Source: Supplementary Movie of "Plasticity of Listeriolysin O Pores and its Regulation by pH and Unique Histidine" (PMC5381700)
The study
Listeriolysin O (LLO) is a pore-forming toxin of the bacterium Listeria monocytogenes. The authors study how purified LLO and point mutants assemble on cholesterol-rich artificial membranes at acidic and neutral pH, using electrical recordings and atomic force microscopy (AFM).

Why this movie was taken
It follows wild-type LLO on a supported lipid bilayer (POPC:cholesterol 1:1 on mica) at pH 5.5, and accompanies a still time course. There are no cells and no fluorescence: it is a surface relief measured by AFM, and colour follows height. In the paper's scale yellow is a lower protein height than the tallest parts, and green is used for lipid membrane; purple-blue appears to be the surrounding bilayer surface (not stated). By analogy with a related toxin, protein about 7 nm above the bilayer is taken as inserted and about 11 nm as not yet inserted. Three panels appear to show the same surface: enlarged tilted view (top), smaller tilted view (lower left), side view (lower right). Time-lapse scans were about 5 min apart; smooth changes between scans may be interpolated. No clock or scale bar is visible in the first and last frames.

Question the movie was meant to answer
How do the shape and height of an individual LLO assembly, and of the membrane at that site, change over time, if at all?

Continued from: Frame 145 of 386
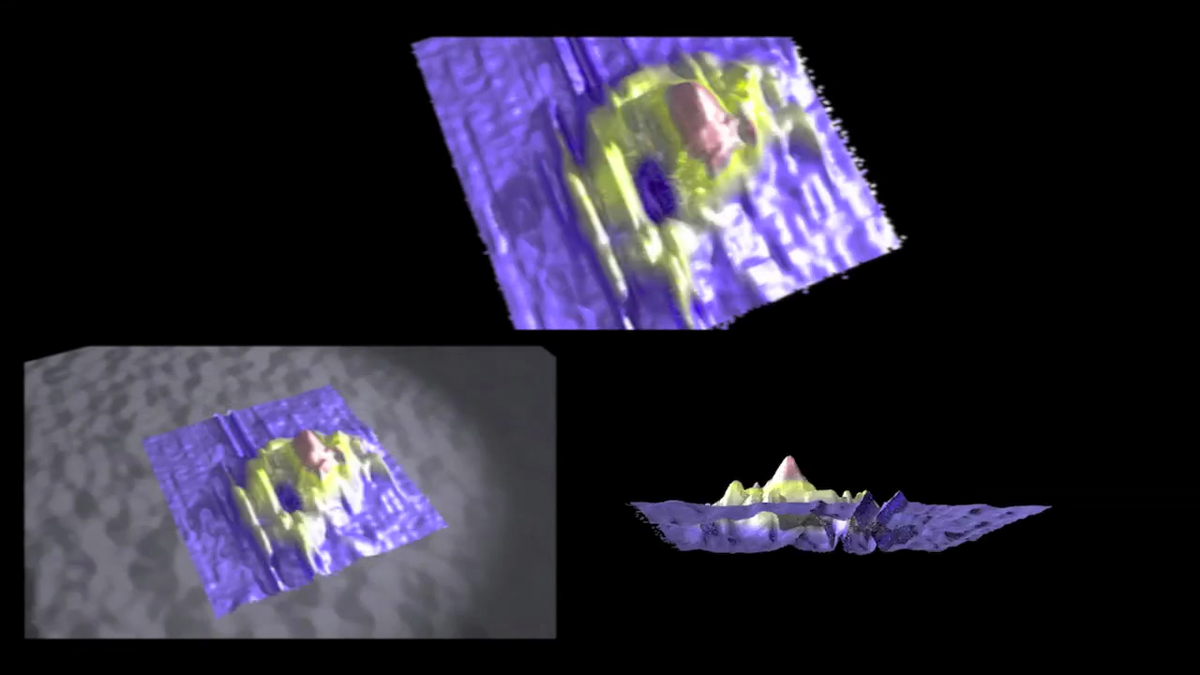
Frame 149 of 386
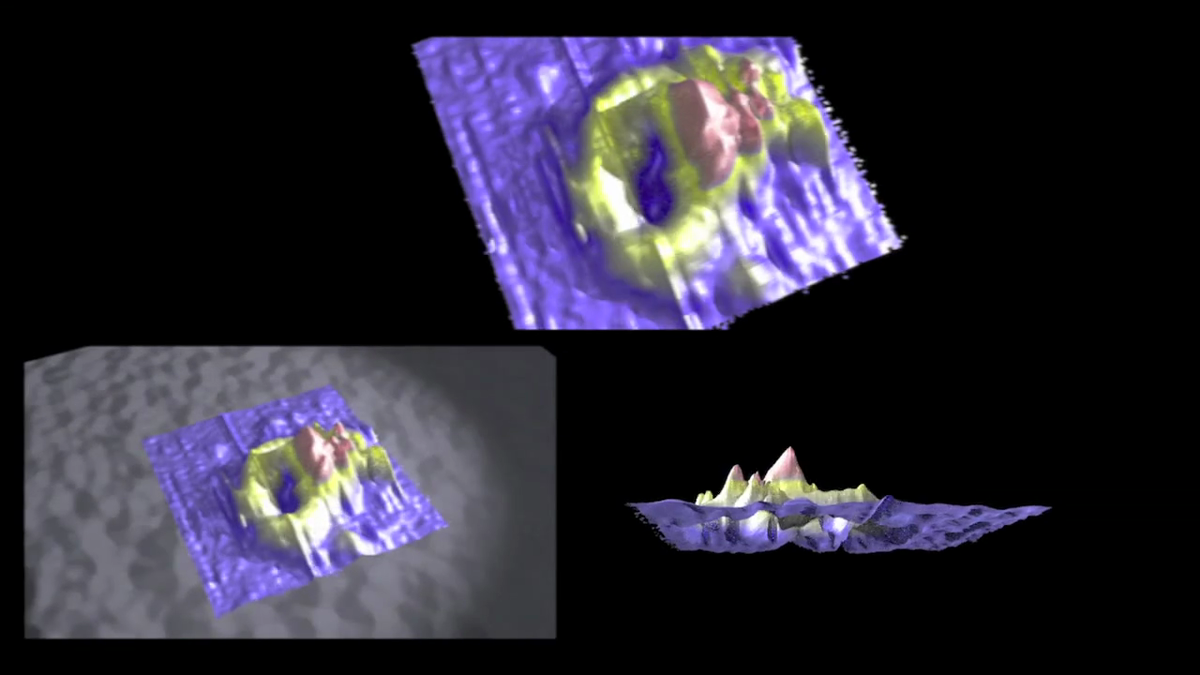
The LLO assembly now forms a nearly complete, lopsided ring around the hollow: low protein makes most of the wall and the tall crest stands on one side. The hollow lengthens and sharpens as the furrows beside it fade. A leftover furrow should have faded with them, so my last note's suggestion that the hollow came from blended scans is weakened, and a real gap among the oligomers is likelier.

In related toxins, arcs join into rings and the enclosed lipid is lost once subunits insert. The low wall could be inserted LLO lining such an opening, but the hollow might still hold lipid, and its true depth is unclear because a tip can undershoot inside steep walls.

The crest broadens and smaller tall peaks grow beside it, with a second peak rising in side view, so insertion is not sweeping through the whole assembly; upright or stacked toxin probably remains. The smooth change suggests interpolation towards one scan, so it gives no assembly rate.

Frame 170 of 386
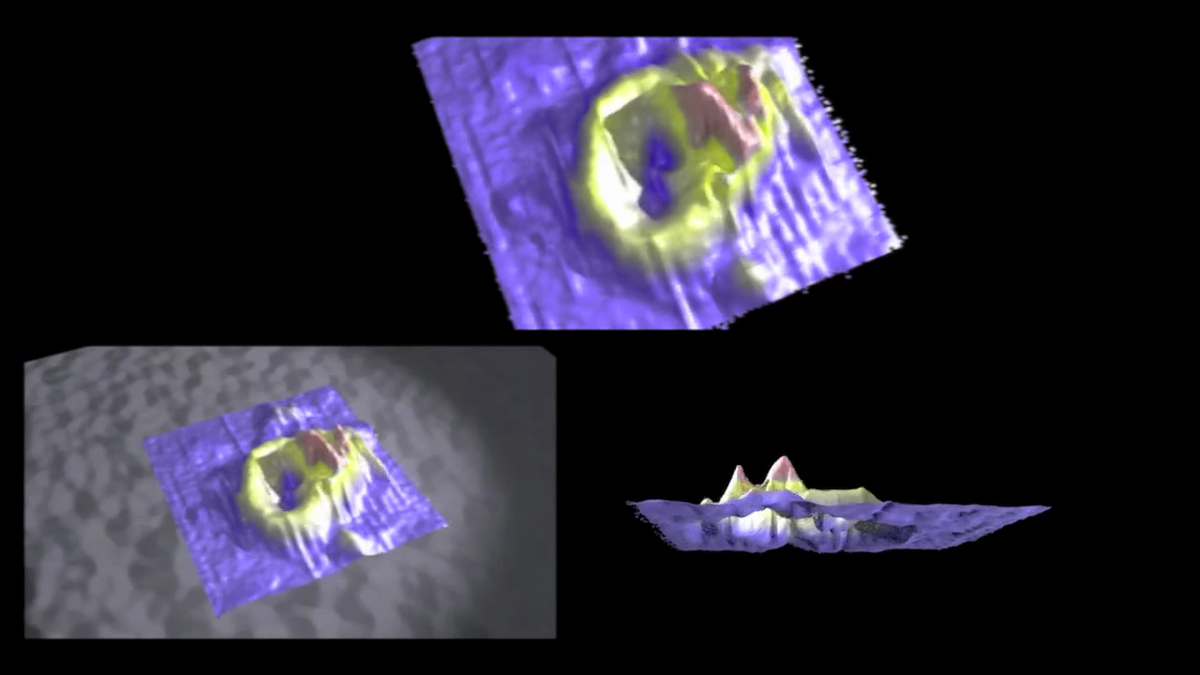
The LLO assembly becomes a rounder, cleaner ring, with wall at the lower height replacing part of its tall crest. The surface holds still for most of the interval, then the crest shrinks quickly to a narrow slanting ridge, and low wall appears beside the hollow where tall protein stood. Upright subunits sinking while staying in the ring would give this pattern. Loss of stacked protein would too, as would a blend with the next scan, and the main peak drops only slightly in side view while the second persists.

Protein outside the ring thins, especially behind the crest, so loose oligomers may have joined the wall or detached.

The hollow survives this change, strengthening the case for a real gap among oligomers. It also narrows into two lobes and looks less deep, so an open pore is still unproven. A broad dark zone outside the ring may be depressed lipid or scan undershoot.

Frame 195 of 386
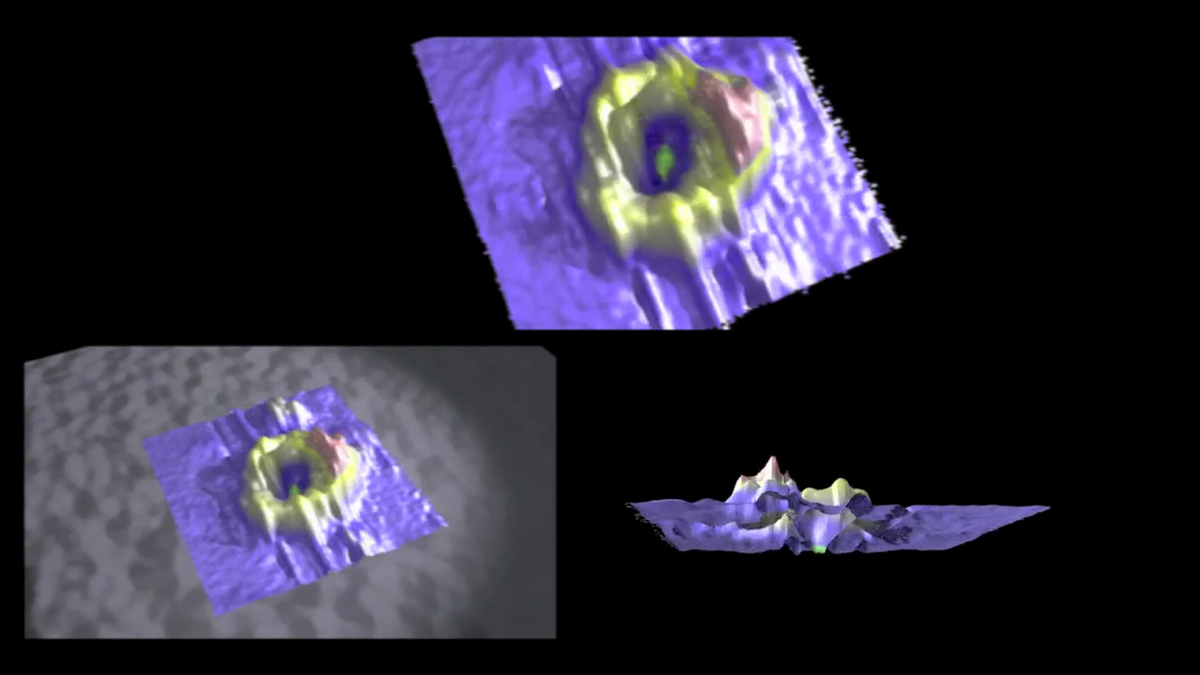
The LLO ring now surrounds a hollow that reaches below the nearby bilayer surface, the strongest sign so far of an opening through the membrane. The ring first settles around one small hollow and holds still, then changes abruptly. The hollow widens, and a spot at its base enters the lowest height band, which until now only small spots and a scan furrow outside the hollow had reached; the side view shows this as a funnel tip under the sheet. Inserted subunits lining the gap could have released the enclosed lipid, although lipid pressed down by the tip would also look low. Furrows deepen beside the ring at the same moment, so tip undershoot remains possible and the depth needs to persist.

The tall crest broadens along one side of the wall, while loose protein behind it disappears. That protein may have joined the ring or detached. Most of the wall stays low, so a pore might open while part of the ring remains upright or stacked.

My last note's two-lobed hollow was probably a blend, since it settled as one.

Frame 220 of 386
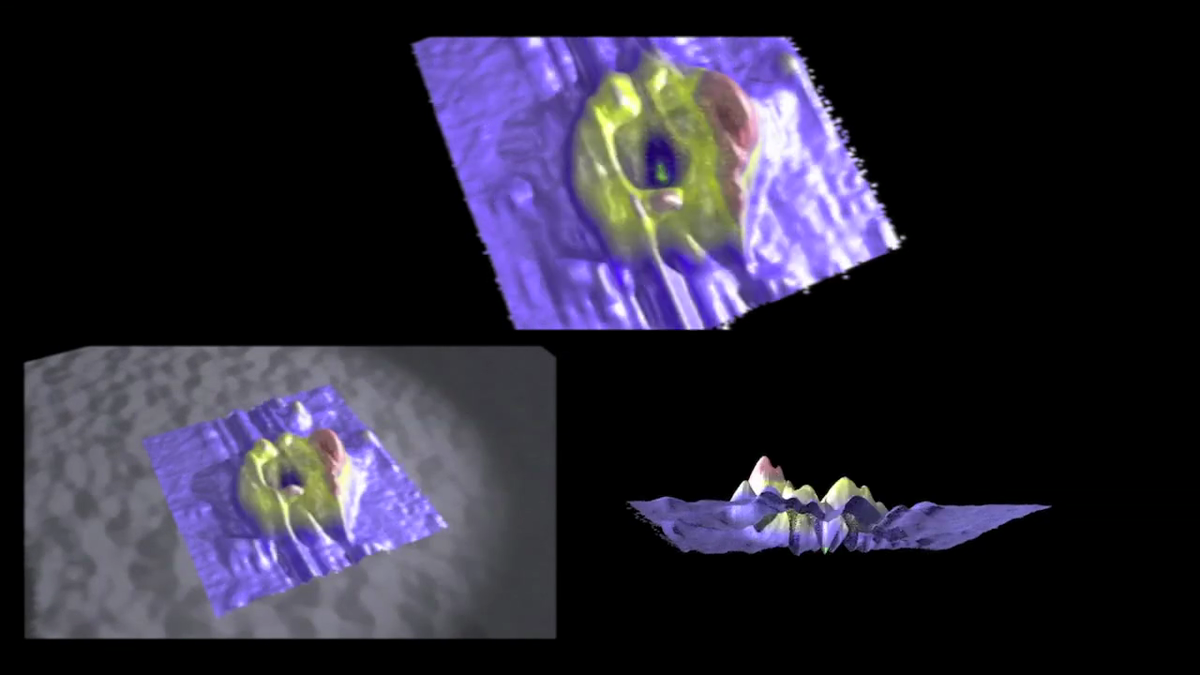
The LLO ring first opens its deepest hollow yet, then its protein closes in on it. The hollow quickly sinks well below the surrounding surface and holds steady, so a completed scan supports the depth I suspected, and my last note probably caught it partway there. Inserted subunits that had released the enclosed lipid would give this depth. A pore is now more plausible but unproven: the paper's scale uses this lowest height band for lipid membrane, so the floor may be depressed lipid, and the tip could undershoot.

The surface then changes abruptly. Low protein thickens the inner wall, a small tall knob appears at the rim, and the funnel in side view nearly vanishes. Oligomers shifting inward or new toxin binding could narrow the gap, with the knob perhaps newly bound or stacked protein. A blend between scans could also make the hollow shallower.

The crest narrows but stretches farther along the outer wall and its peak drops slightly. The assembly as a whole does not lose tall area, so this looks more like redistribution or a blend than insertion.

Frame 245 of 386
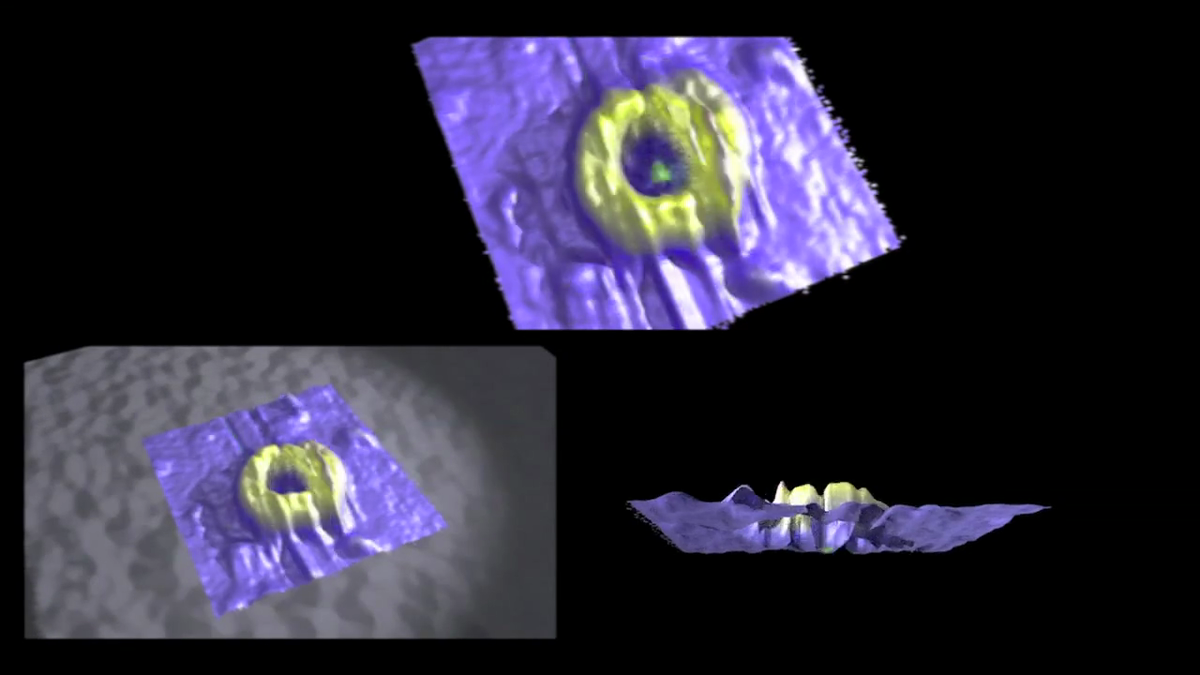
The LLO assembly shows its most extensive tall protein so far, then loses all of it, and now looks most like an inserted ring. It first settles and holds with several tall peaks, a larger rim knob and a shallower hollow; tall protein covers about two and a half times its area in the previous held surface. Inserted subunits should not rise, so newly bound or stacked toxin fits this growth, although the tall ridges run with the furrows and poor tracking may inflate them.

The change then comes abruptly. Crest and knob fall to the wall's height, the side view flattens to a row of similar low peaks, and the hollow widens, rounds out and reaches the lowest height band again inside a continuous wall. Upright subunits sinking together, with enclosed lipid leaving, would explain all three. The protein's footprint also shrinks by about a quarter, which sinking alone would not do, so detachment of stacked protein or recovering tip tracking probably contributes.

A blend can also level peaks, so this state must persist. The depth could still be depressed lipid or tip undershoot, and furrows beside the ring remain. Small raised deposits, which appeared in the held surface, also fade, possibly loose toxin leaving.

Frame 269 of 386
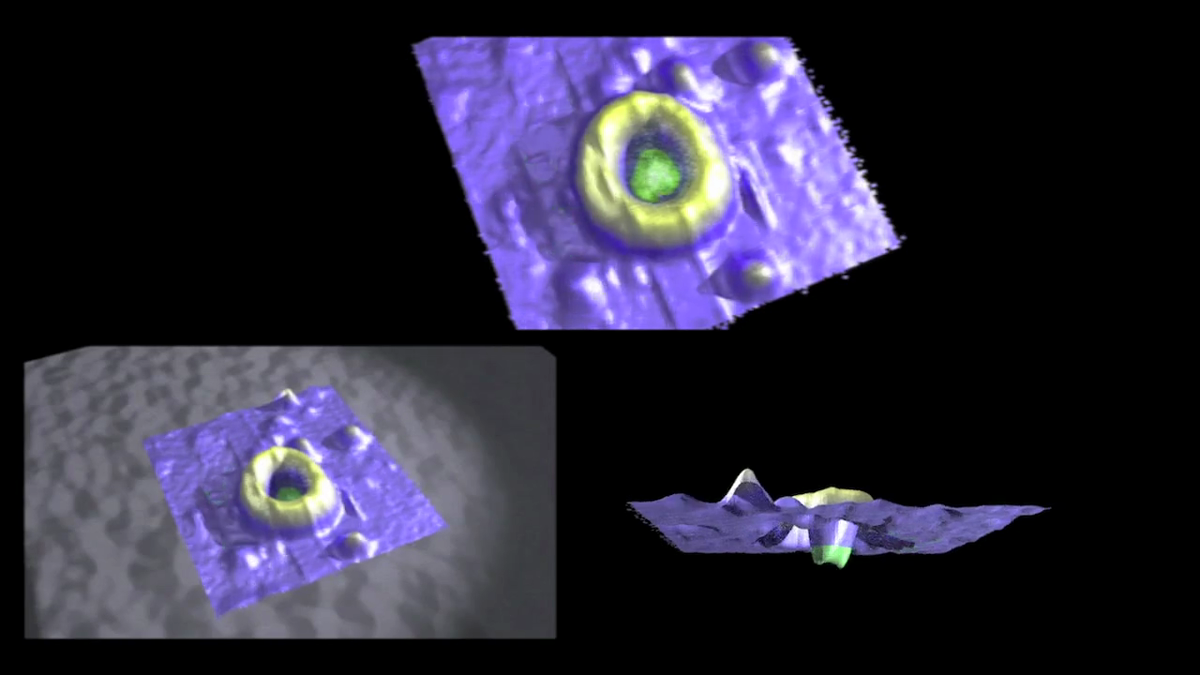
The LLO assembly now settles into a closed, even and more compact ring around a broad, deep hollow, which fits a prepore whose subunits have sunk together and opened the membrane. The ring forms early and then holds steady with its whole wall at the lower height. This is probably a completed scan, so the loss of tall protein in my last note was not just a blend. The protein's footprint shrinks by about two fifths as the shoulder outside the wall vanishes, so loose protein has left, or the tip traces the wall more cleanly.

In side view the rim is level, and the hollow reaches well below the sheet with a broad floor, as expected if the enclosed lipid has left. Most furrows have faded, which makes tip undershoot less convincing, but the floor could still be depressed lipid.

Patches of bilayer beside the ring also enter the lowest height band, then fade while the hollow stays. They could be transient thinning or a scan offset, and they show that this band alone does not prove a pore.

Small peaks outside the ring barely reach the lower protein height. One looks taller than the wall in side view, but its height coding does not, so it is probably just nearer the viewer. They may be uninserted or aggregated toxin, or lipid thrown out of a pore, as reported when the related toxin suilysin inserts (PMC4381977). My suggestion that loose toxin was leaving is weakened for these deposits.

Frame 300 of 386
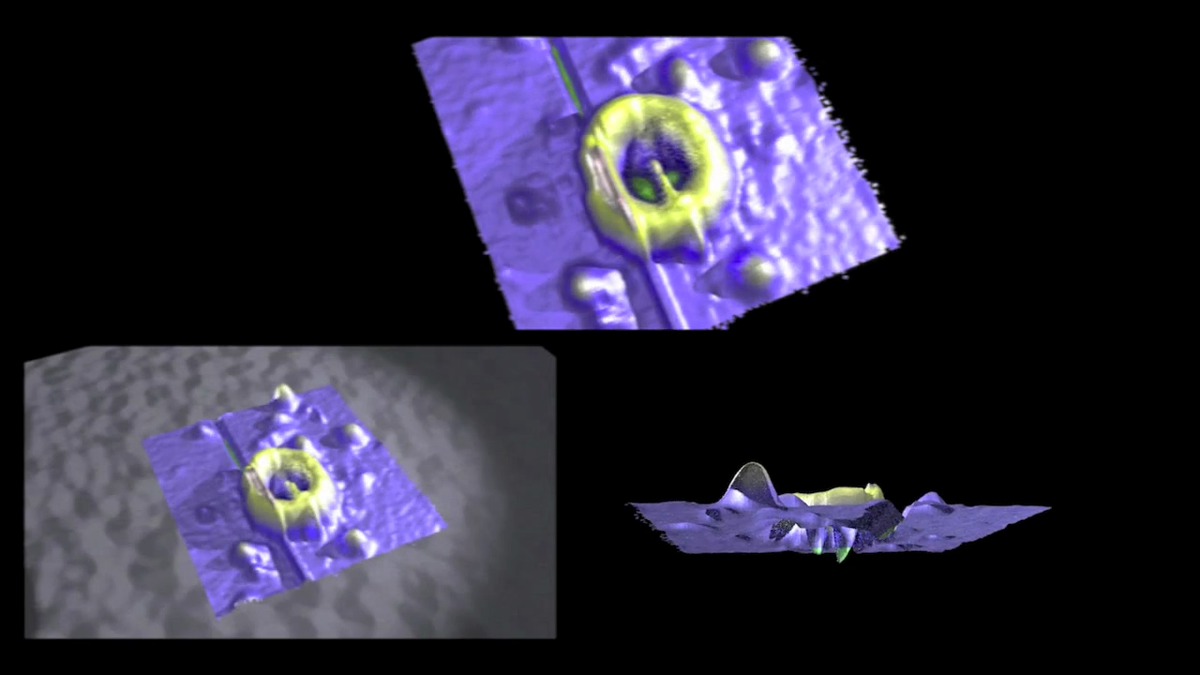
The LLO ring holds as a stable, even structure for most of this interval, as expected if inserted subunits are locked in place by their hairpins. It settles into a new scan with the wall still at the lower height, a rounder and slightly smaller outline, and the deepest hollow yet, on a smoother bilayer. With the furrows nearly gone, the depth is harder to dismiss as tip undershoot, so a membrane-spanning pore is now the best reading, though a floor of depressed lipid is not excluded. A small speck in a dark patch of bilayer shows in this held scan, where one was seen before.

The surface then changes abruptly. A thin ridge grows into the hollow and splits its deep floor in two, the pit becomes shallower, a strip on one side of the wall just reaches the tall height, and the speck vanishes from its patch. Loose protein or lipid could have entered the opening, and new toxin could have stacked on the rim. But both features run parallel to a furrow and ridge that cross the bilayer on either side of the ring, so unstable tip tracking is likelier. Inserted subunits should not rise again, and the rest of the wall does not.

Larger deposits outside persist, so insertion of this ring did not clear the surrounding toxin, aggregates or lipid. None is coded as tall as the ring's earlier crest.

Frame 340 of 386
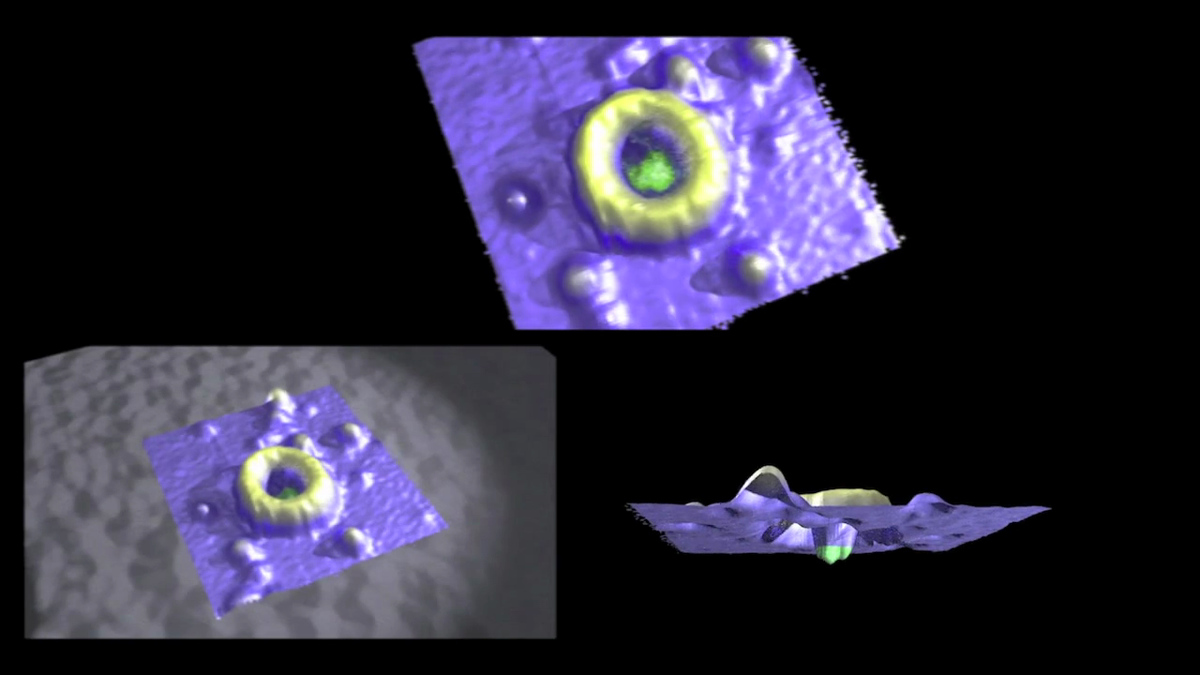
The LLO ring returns to an even, closed shape around one deep hollow, as expected if its subunits have stayed inserted through several scans. The ridge that split the hollow and the tall strip on the wall first hold still, then vanish quickly together with the furrow and ridge crossing the bilayer. The clean ring then hardly changes, so it is probably a completed scan. This supports my view that those features came from one badly tracked scan, not from material entering the pore or toxin stacking on the rim.

The wall stays at the lower height, and the side view shows a single blunt pit below the sheet where there were separate points, although it is shallower than before the bad scan. That favours a lasting opening whose measured depth varies with how well the tip enters it; depressed lipid at its floor is still not excluded.

Beside the ring, the small speck returns inside its dark patch, where it stood before the badly tracked scan. That favours a real, fixed deposit that the bad scan missed, possibly toxin on disturbed lipid, rather than newly bound protein. The other deposits remain separate, so nearby protein has not joined the ring.

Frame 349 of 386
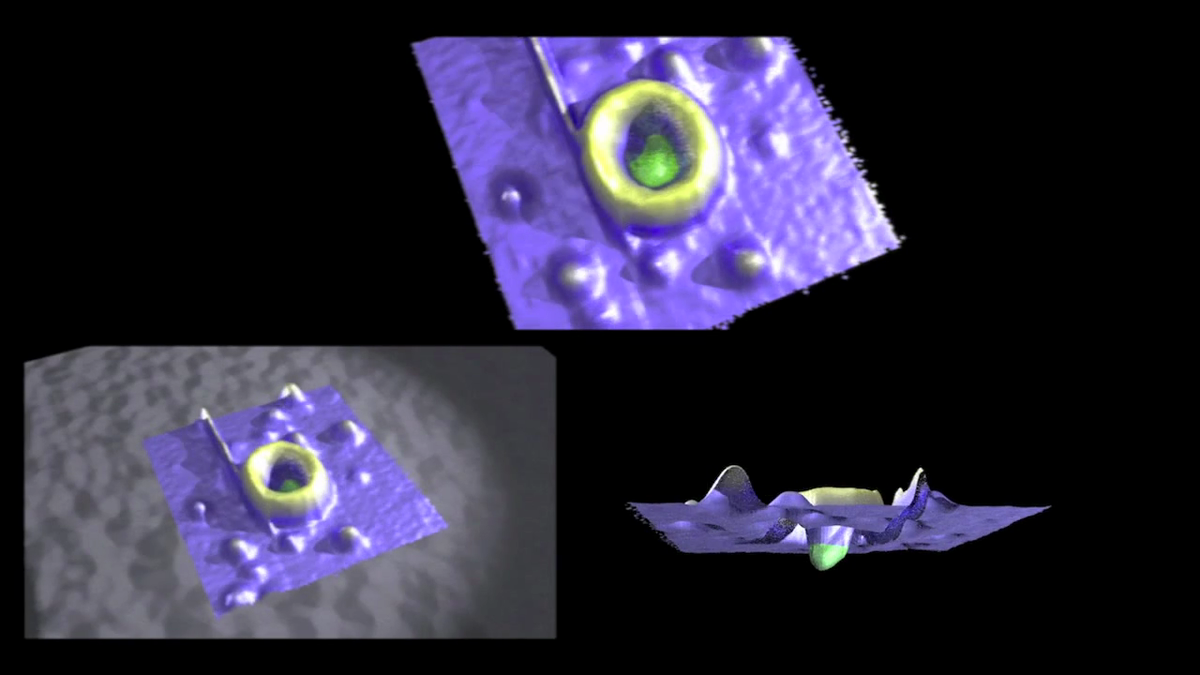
The LLO ring keeps its inserted-looking form while its opening regains the depth it had before the badly tracked scan. The rim stays level in side view and closed at the lower height, and the pit beneath grows from blunt to a deep, rounder funnel, no deeper than the ring's earlier maximum. A locked ring of subunits around an emptied lipid disc would keep its height like this, so I read the return as better tip access and not a pore still growing. The wall becomes smoother and covers about a fifth less area. Loosely attached protein could have left, although better tip access would also slim the wall; depressed lipid at the floor is still possible.

Outside, the speck in the dark patch persists, which favours a real deposit, possibly toxin. A new small mound appears close to the ring and could be newly bound or relocated protein or lipid. The deposit that looks tallest in side view sinks and then rises again at a shifted position, so that dip is probably a blend between scans, not insertion and reversal.

A tall, straight ridge now runs from the ring's outer edge along the earlier streak direction. It is probably a tracking fault, since the ring itself is not distorted.

